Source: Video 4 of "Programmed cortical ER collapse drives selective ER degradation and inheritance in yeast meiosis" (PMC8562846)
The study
The authors film living diploid budding yeast (Saccharomyces cerevisiae, SK1 strain) placed in sporulation medium, in which cells undergo meiosis and form spores (gametes). They follow the ER and proteins that shape it or attach it to the plasma membrane, and ask how the ER is handled as gametes are made.

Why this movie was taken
At least six proteins tether the ER to the plasma membrane in yeast; each was tagged with GFP and filmed through meiosis. This movie shows one of them, the tricalbin Tcb3, an integral ER membrane protein, in a wild-type cell with no drug treatment. Green: Tcb3-GFP, tagged at its endogenous locus. Magenta: Htb1-mCherry, a histone that marks chromatin. Single panel, wide-field epifluorescence, 30 °C, one image every 10 min for 16 h; the clock in the frames reads hr:min. Scale bar 2 µm.

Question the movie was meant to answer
Where is Tcb3 in the cell over the course of meiosis and spore formation, and do its distribution and amount change?

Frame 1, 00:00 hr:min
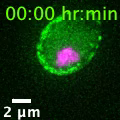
This diploid yeast cell has not yet divided its nucleus and still holds its ER against the plasma membrane: Tcb3 lines most of the visible cell edge, while Htb1 marks a single, undivided chromatin mass about 2.5 µm across, lying off-centre near the cortex. That places it before anaphase I, anywhere from premeiotic S phase to metaphase I, which one frame cannot separate.

Yeast ER has two main domains, the nuclear envelope and a cortical network of sheets and tubules, joined by a few connections. Tcb3 is anchored in the ER by a membrane hairpin, and its cytosolic C2 domains bind plasma membrane lipids, bridging a gap of about 22 nm in vegetative cells (PMC6863393). As expected for a tether, it is enriched at the cortex and forms no clear ring around the chromatin. The line is patchy, with gaps and isolated spots along one flank; in vegetative cells Tcb3 prefers tubular cortical ER, so the patches may mark tubules. The fainter interior signal is probably mostly out-of-focus cortex and autofluorescence.

Starvation now drives two divisions without budding, after which new prospore membranes enclose the four nuclei inside the mother cell. The experiment asks whether Tcb3 stays with the old plasma membrane, detaches, enters the spores or is destroyed.

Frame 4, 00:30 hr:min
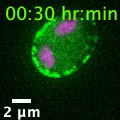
The cell has gone through anaphase I, separating its homologous chromosomes, while its Tcb3-containing ER stays tethered to the plasma membrane. Htb1 marks one compact mass until 00:10, an hourglass spanning much of the cell at 00:20, and two separate masses by 00:30, so segregation took no more than about 20 minutes. This timing rules out the earlier option of premeiotic S phase: the cell began in late prophase I or metaphase I.

Yeast keeps its nuclear envelope through the divisions, so the hourglass is probably chromatin stretched by the elongating spindle within one continuous nucleus. The two masses may therefore still share an envelope, which Htb1 cannot show.

Tcb3 does not visibly follow the nucleus: it remains in cortical segments, without a clear ring around either mass. The gaps look somewhat sharper, but they existed before and shift between time points, so this is not yet detachment. Meiosis I chromosome segregation therefore does not by itself require losing this tether from the cortex.

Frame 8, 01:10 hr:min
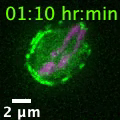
The cell has entered anaphase II, separating sister chromatids on two spindles while most visible Tcb3 remains at the plasma membrane. The two Htb1 masses drew together by 00:50, as expected if spindle I had disassembled and they shared one nucleus. A thin chromatin process extended across the cell at 01:00, and by 01:10 two roughly parallel streams span it, with chromatin concentrated toward their ends. The second segregation thus began about 40 minutes after the first; in yeast no DNA replication intervenes. The streams are probably still linked within a continuous nuclear envelope, so four separate nuclei cannot yet be claimed.

Tcb3 stays bright along one side of the cortex but is more fragmented on the opposite flank, where some patches seem to lie inward and faint signal appears near the chromatin. This could be the first release of ER from the plasma membrane, or cortex seen obliquely as the cell changes shape; one time point cannot decide. Tcb3 shows no wholesale loss.

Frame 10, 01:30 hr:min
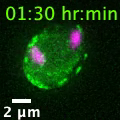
The cell is completing anaphase II, and its cortical ER is now reorganising. The stretched chromatin retracts toward the spindle poles: Htb1 still shows trailing strands at 01:20, but by 01:30 only two compact masses lie at opposite sides. Four chromatin sets are expected; the other two are probably out of focus or superimposed, so Htb1 does not show a return to two nuclei.

Tcb3 now breaks up even along the flank where it was nearly continuous. The line shortens over two successive time points, leaving dimmer segments, while granular Tcb3 signal becomes more evident in the interior. On the opposite flank, a few bright patches sit outside this interior signal, across a dark gap. This strengthens the case for partial ER release, with some Tcb3 remaining at the old plasma membrane, probably through persisting tethers. A focus change could contribute, and local protein loss could also thin the line, so the interior signal is not proof of relocation. Neither nucleus has gained a clear Tcb3 ring.

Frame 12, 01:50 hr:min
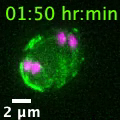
The cell has finished segregating its sister chromatids: Htb1 now marks four compact masses, in pairs at opposite sides of the cell. One pair resolves by 01:40 and the other by 01:50, confirming that the two masses seen at 01:30 were overlapping sets. Four chromatin sets do not yet prove four separate envelopes or spores.

Tcb3 is dividing unevenly between cortex and interior. Along the flank beside one chromatin pair it forms a smooth, bright line, but around the rest of the cell cortical stretches keep shortening and dimming. At the same time interior Tcb3 becomes patchier than at any earlier point: a curved strand borders one chromatin pair, and a granular band runs along the far side of a smooth, dark central area, probably the vacuole. This fits partial ER release, with tethers held elsewhere. It comes at the stage when, in the same study, a general ER marker and the related Tcb1 also show more interior signal. The strand is open and lies outside the chromatin, so it is not a nuclear ring. Prospore membranes are probably growing now, but they are unlabelled.

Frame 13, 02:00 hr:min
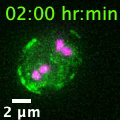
The four haploid chromatin sets have moved inward from the cortex, as expected when spindle II disassembles and stops holding them at the cell's far ends. Each Htb1 pair shifts by roughly 1 µm and reorients, yet all four masses stay separate and compact, so segregation is not reversing. Growing prospore membranes may also be drawing the nuclei in, but they are unlabelled, and cell rotation could contribute.

Tcb3-containing ER becomes less continuous along the cortex beside the lower pair: the smooth line of 01:50 is now broken segments, with a broader granular band just inside it. This suggests that release is reaching this flank too, although obliquely viewed cortex would look similar. Some tethering clearly persists, because one segment stays bright and, beyond the other pair, Tcb3 forms a thin cortical arc across a dark gap from the interior signal. That arc weakens my earlier impression that the outlying patches were simply fading. No nucleus has gained a Tcb3 ring.

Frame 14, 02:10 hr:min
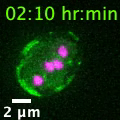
The four haploid chromatin sets are now moving independently, as expected if they sit in separate nuclei, each probably carried in its own prospore membrane. Htb1 no longer marks two opposite pairs: two masses abut near the cell centre, with one farther out on either side. Some shifted by more than 1 µm in ten minutes, and identities cannot be followed with certainty at this interval. The touching pair may simply overlap in depth, and nuclear division and prospore membranes remain unlabelled.

Much Tcb3-containing ER stays at the old plasma membrane, but less than before the divisions: clear cortical signal now covers about half of the visible edge, against roughly 85% at the start. Part of the 02:00 loss reverses, because the flank beside the outer lower mass forms a more continuous line again, so focus or oblique cortex contributed there. The arc beyond the upper mass persists, supporting stable tethering. Interior Tcb3 dims by about 15% within ten minutes and loses much of its patchiness. The released ER may be dispersing or being degraded, since selective ER autophagy operates in yeast gametogenesis (PMC13720134), but a focus change could also hide it. No nucleus has a Tcb3 ring.

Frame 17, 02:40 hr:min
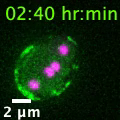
The cell has entered a slower phase after the divisions, with each haploid nucleus probably now inside its own closed prospore membrane. These membranes are unlabelled here, but in this strain background closure follows soon after anaphase II (PMC10890087). Htb1 still marks four compact masses, and they keep their order from 02:10 instead of rearranging. The outer two gradually move apart, from about 4.0 to 4.8 µm, and the upper one nears its cortex, while the central pair only reorients. The gradual spreading would fit rounding spores taking up more room, but slow rotation of the cell could also contribute.

Tcb3 remains tethered to the old plasma membrane, in the same main cortical stretches and the arc beyond the upper nucleus, still covering about half of the visible edge. The gap along the left flank is wider by 02:40 and the lower right stretch is more beaded, but such breaks have come and gone before, so they do not establish detachment. Interior Tcb3 stays dim and diffuse, without a ring around any nucleus. Over these 30 minutes Tcb3 shows neither visible transfer into spores nor wholesale destruction; retention outside them is the favoured reading.

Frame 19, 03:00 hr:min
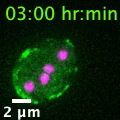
The four haploid nuclei appear to have settled into position, as expected if prospore membranes are now confining them, although those membranes remain unlabelled. The four Htb1 masses keep their order, and the outer two stay about 4.7 µm apart, so the earlier spreading has levelled off. The central pair pulls apart from roughly 0.8 to 1.1 µm and now resolves as two bodies, which fits separate compartments; one dims at 02:50 and recovers, probably by moving in depth. Slight rotation of the cell could account for some of this.

Tcb3 still tethers ER to the old plasma membrane in all the main stretches. The left-flank gap that had opened by 02:40 largely fills by 02:50, and the beaded lower right stretch becomes a more continuous line, so neither break was lasting detachment. The left cortex now looks broader and partly double, which could be ER lying just inside the membrane or obliquely viewed cortex. No nucleus gains a Tcb3 ring, which again favours retention outside the spores.

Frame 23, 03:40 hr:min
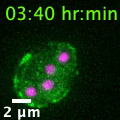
The haploid nuclei are still spacing out, probably as the immature spores round up and pack together, although spore membranes are unlabelled. The central Htb1 masses separate from about 1.1 to 1.4 µm by 03:10, hold there, then reach roughly 1.6 µm at 03:40, while the outer pair stays near 4.8 to 5.0 µm. "Settled" in my last note was therefore premature. The upper central mass dims after 03:10 and stays weaker, most likely because that nucleus moved in depth rather than lost histone.

Tcb3 still tethers ER to the old plasma membrane. The double left cortex becomes a single line by 03:10, so it was transient, and the cap beyond the upper nucleus grows more continuous. By 03:40, however, the left and lower right lines are thinner or dimmer and granular interior Tcb3 is more evident. This could be partial release, but oblique cortex or a focus shift misled me before. No nucleus has a Tcb3 ring, so entry into spores remains unsupported.

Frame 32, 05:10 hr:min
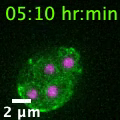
The immature spores are probably rounding up and packing inside the mother cell, and the ER held at its plasma membrane is becoming confined to fewer places. The central Htb1 masses separate from about 1.6 to 2.3 µm, mostly by 04:20, while the outer pair barely changes. The near-row becomes a staggered arrangement with neighbours a little over 2 µm apart, as packed compartments would give, although spore membranes are unlabelled.

Tcb3 shrinks steadily in the upper left cortical patch, from a long segment to a spot. This progressive loss is more convincing than the earlier flicker, but it could be local release, ER retraction or degradation. The left line seen thinning at 03:40 recovers by 04:00, then contracts to a curled patch beside the lower left nucleus. The lower cortex stays lined, and the cap around the upper nucleus becomes beaded and looped, perhaps ER squeezed between spore and plasma membrane. Its arc lies about 1 µm or more from the chromatin centre, too far out to suggest nuclear envelope. Tcb3 persists overall, still favouring retention outside spores.

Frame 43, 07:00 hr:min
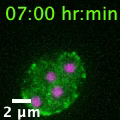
The immature spores probably now fill much of the mother cell, leaving Tcb3-containing ER in the narrow cytoplasm around and between them, or just inside their edges. From 05:50, curved Tcb3 lines run between nuclei and around the upper ones, roughly 1 µm from the chromatin centres: too far out for a nuclear envelope, about right for a spore outline. Wide-field imaging cannot separate ER squeezed outside the spores from ER just beneath their new membranes. At 07:00 the line around the upper central nucleus is fainter, but an outline around the lower central compartment remains. No nucleus gains a Tcb3 ring.

The compartments still adjust: the central Htb1 masses come back from about 2.4 to 1.7 µm, unevenly, while the outer pair stays near 5 µm.

The upper left cortical patch regains several spots by 05:30 and persists, so the steady loss described at 05:10 was not lasting. The left patch fades after 06:00, and the lower right cortex becomes beaded, with some patches inward, but the bottom stays lined. Overall Tcb3 signal holds steady, with no abrupt loss that would suggest vacuolar lysis of the mother cytoplasm.

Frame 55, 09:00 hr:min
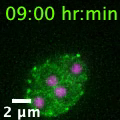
The four immature spores probably now occupy rounded, tightly packed compartments, with Tcb3-containing ER tracing their edges. The Tcb3 arcs become more complete: one borders a dim, rounded area beside the lower central nucleus from 07:20 to 08:00, and another nearly encloses a compartment about 2 µm wide around the upper central nucleus by 08:40. Both nuclei sit toward the inner side of their compartments, so the arcs are not nuclear envelopes. Dim interiors with bright edges fit either ER squeezed outside the spores or ER just beneath the spore membranes; wide-field imaging cannot choose between them.

The upper nucleus moves outward, from 2.2 to 2.8 µm from its nearest neighbour, as the notch between its lobe and the rest of the cell disappears; repacking or rotation could explain both.

Cortical Tcb3 becomes beaded: the bottom line breaks up by 09:00 while separate patches appear along the left edge. This may be ER fragmentation or gradual turnover, but total signal is unchanged, with no abrupt loss indicating vacuolar lysis.

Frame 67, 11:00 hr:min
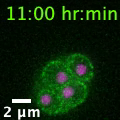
The mother cell has probably undergone vacuolar lysis, stripping the remaining Tcb3 patches from its old plasma membrane. Bright patches still dot the cortex at 09:40, fade at 09:50, are gone by 10:00 and do not return. Defocus may blur 10:00, but cannot easily explain their absence once sharp outlines reappear. Vacuolar rupture releases proteases that degrade material left outside the spores (PMC6711709). The vacuole is unlabelled here, but in the same study's movie of the tether Ist2 the cortical patches and the mother vacuole membrane vanish within the same 30 minutes. Total signal falls by only a few percent as the patches go, so much of the GFP probably disperses as protease-resistant fragments rather than disappearing.

The four Htb1 nuclei persist, as expected if spore membranes protect them. Thinner, more even Tcb3 lines outline rounded compartments, clearest around the upper nucleus. The cell becomes more lobed, and the outer nuclei draw closer, from about 5.3 to 4.8 µm, consistent with the mother envelope drawing in around the spores.

Because these outlines outlast the patches, some Tcb3 probably tethers ER beneath the spores' own plasma membranes, inherited or newly made. Undigested ER between spores remains possible.

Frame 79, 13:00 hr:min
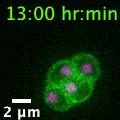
The ascus compacts abruptly around its four immature spores. Through 12:00 the compartments keep faint outlines, with a hazy margin of signal on the left flank. Within one ten-minute interval, 12:00 to 12:10, that margin disappears, the cell's outline shrinks by about 7%, the central Htb1 masses jump from about 2.0 to 1.3 µm apart, and total signal rises by about a quarter, most strongly where spores meet. The masses then relax to about 1.8 µm, and by 13:00 thin rims bound rounded compartments about 2.6 µm wide.

Compaction of the ascus is known to follow rupture of the mother vacuole (PMC10890087). Coming two hours after the cortical patches vanished, it is more likely a later consequence than the lysis itself; the same study's Ist2 and Tcb2 movies show the same order. The gain is too sudden for new Tcb3 synthesis. It probably reflects mother residue, including GFP freed by digestion, squeezed between the spores, together with abutting, overlapping rims; a change in spore or ascus optics is also possible. Signal between spores is therefore poor evidence for tethered ER.

Because the outer rims outlast this collapse, Tcb3 within spores, tethering ER to their own plasma membranes, becomes more likely. No nucleus has gained a Tcb3 ring.

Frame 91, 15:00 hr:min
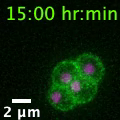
The tetrad has stopped reorganising on a large scale, and Tcb3-containing ER stays at the edge of each spore, as a stable tether to the spore's own plasma membrane would. The nuclei are more mobile than this ER. The upper central Htb1 mass drifts by nearly 1 µm from one side of its compartment toward the centre of the tetrad, mostly by 14:00, while the Tcb3 rim around that compartment keeps its shape. The central masses close from about 1.8 to 1.3 µm by 13:40 and then hold. Either the nucleus slides within the spore or the whole spore rolls; the rim looks much the same all round, so these cannot be told apart.

No nucleus gains a Tcb3 ring. The signal dims gradually, by about a sixth since 13:00, more in the middle of the tetrad than at its outer rim. Residue between the spores may be clearing, but Htb1 fades as well, so photobleaching probably accounts for much of it; either way nothing here suggests a lasting rise in Tcb3. The rims' persistence also argues against general digestion still spreading.

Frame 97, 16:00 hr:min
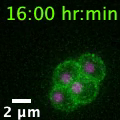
The tetrad has reached a steady arrangement: four separate haploid nuclei persist, and Tcb3-containing ER still lines each spore's periphery, as expected for tethering to the spore plasma membrane. The Htb1 masses keep their order, the outer pair stays about 4.5 µm apart, and the central pair moves only slightly. The lower central mass dims from 15:10 to 15:30 and recovers by 15:40, while its spore turns hazy and the lower left one looks clearer. That fits a small tilt or focus change, not histone loss.

Tcb3 signal keeps falling slowly, by about 6% this hour, and Htb1 fades too, so photobleaching is the simplest cause and turnover of the tether need not be invoked.

Over the whole movie, Tcb3 stays largely cortical through both divisions, though covering less of the edge after anaphase II; the old cortical patches later vanish, probably by vacuolar digestion, and spore rims remain. Whether those rims hold inherited or newly made Tcb3 is still unresolved, and no nuclear ring ever became clear.

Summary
Tcb3 bridges cortical ER to the plasma membrane, and this cell kept much of that bridge through both meiotic divisions. At 00:00 Tcb3 lined most of the mother cortex around one undivided nucleus. Htb1 separated in anaphase I by 00:30, began stretching in anaphase II at 01:00, and formed four masses by 01:50. Between 01:10 and 02:00 cortical stretches shortened while interior Tcb3 became patchy, suggesting partial release of ER; afterwards about half of the visible edge still carried clear signal, against roughly 85% at the start. The haploid nuclei then spaced out, probably as immature spores rounded and packed, and by 09:00 cortical Tcb3 was reduced to beads, with arcs around rounded compartments. The mother's cortical patches vanished between 09:40 and 10:00, probably through vacuolar lysis, and the ascus compacted abruptly at 12:00–12:10. The vacuole and spore membranes are unlabelled. From 13:00 to 16:00, Tcb3 rims about 2.6 µm wide outlined the spores, probably as tethers beneath their own plasma membranes.

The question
The movie answers this partly. Its distribution is clear: Tcb3 is cortical before and through the divisions (00:00, 01:50), remains mainly at the old plasma membrane afterwards with reduced coverage (03:00), becomes beaded (09:00), and finally outlines the spores (16:00), never forming a clear nuclear ring. Wholesale cortical collapse at anaphase II is not seen; partial release is likely but not proven. Its amount is less certain. Total signal drops about 14% between 01:50 and 02:30, as the interior patches fade, then holds until about 09:00. It changes little as the patches vanish, rises by about a quarter at compaction, then declines slowly alongside Htb1. Focus, bleaching, autofluorescence and free GFP left by digestion prevent reading this as Tcb3 protein. One cell without a spore membrane marker cannot tell inherited from newly made Tcb3, or strictly place the rims inside spores.

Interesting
First, mother cortical patches vanish by 10:00, about two hours before the abrupt compaction. The mother may be cleared in two steps, with proteases first removing tethered ER and the ascus collapsing later. Confidence is moderate: in the same study's movie of Ist2 with a vacuole membrane marker, patches and mother vacuole membrane disappear within the same 30 minutes and compaction follows about four hours later. What sets the delay is unknown. Film Tcb3 with a vacuolar membrane marker at one-minute intervals, with and without vacuolar proteases.

Second, spore rims outlast the mother patches. Spores may rebuild ER–plasma membrane contacts using inherited or new Tcb3. Rim persistence is well supported; their origin is not. Photoconvert Tcb3 before anaphase II and add a spore membrane marker; electron microscopy could confirm contacts.

Third, interior Tcb3 turns patchy only briefly, around anaphase II, then dims as cortical coverage settles at a lower level. A small Tcb3-bearing part of the cortical ER may be released and then degraded or dispersed, while most stays tethered. Confidence is low to moderate, since focus could contribute. Image Tcb3 with a general ER marker in confocal stacks, and compare mutants lacking ER autophagy receptors.

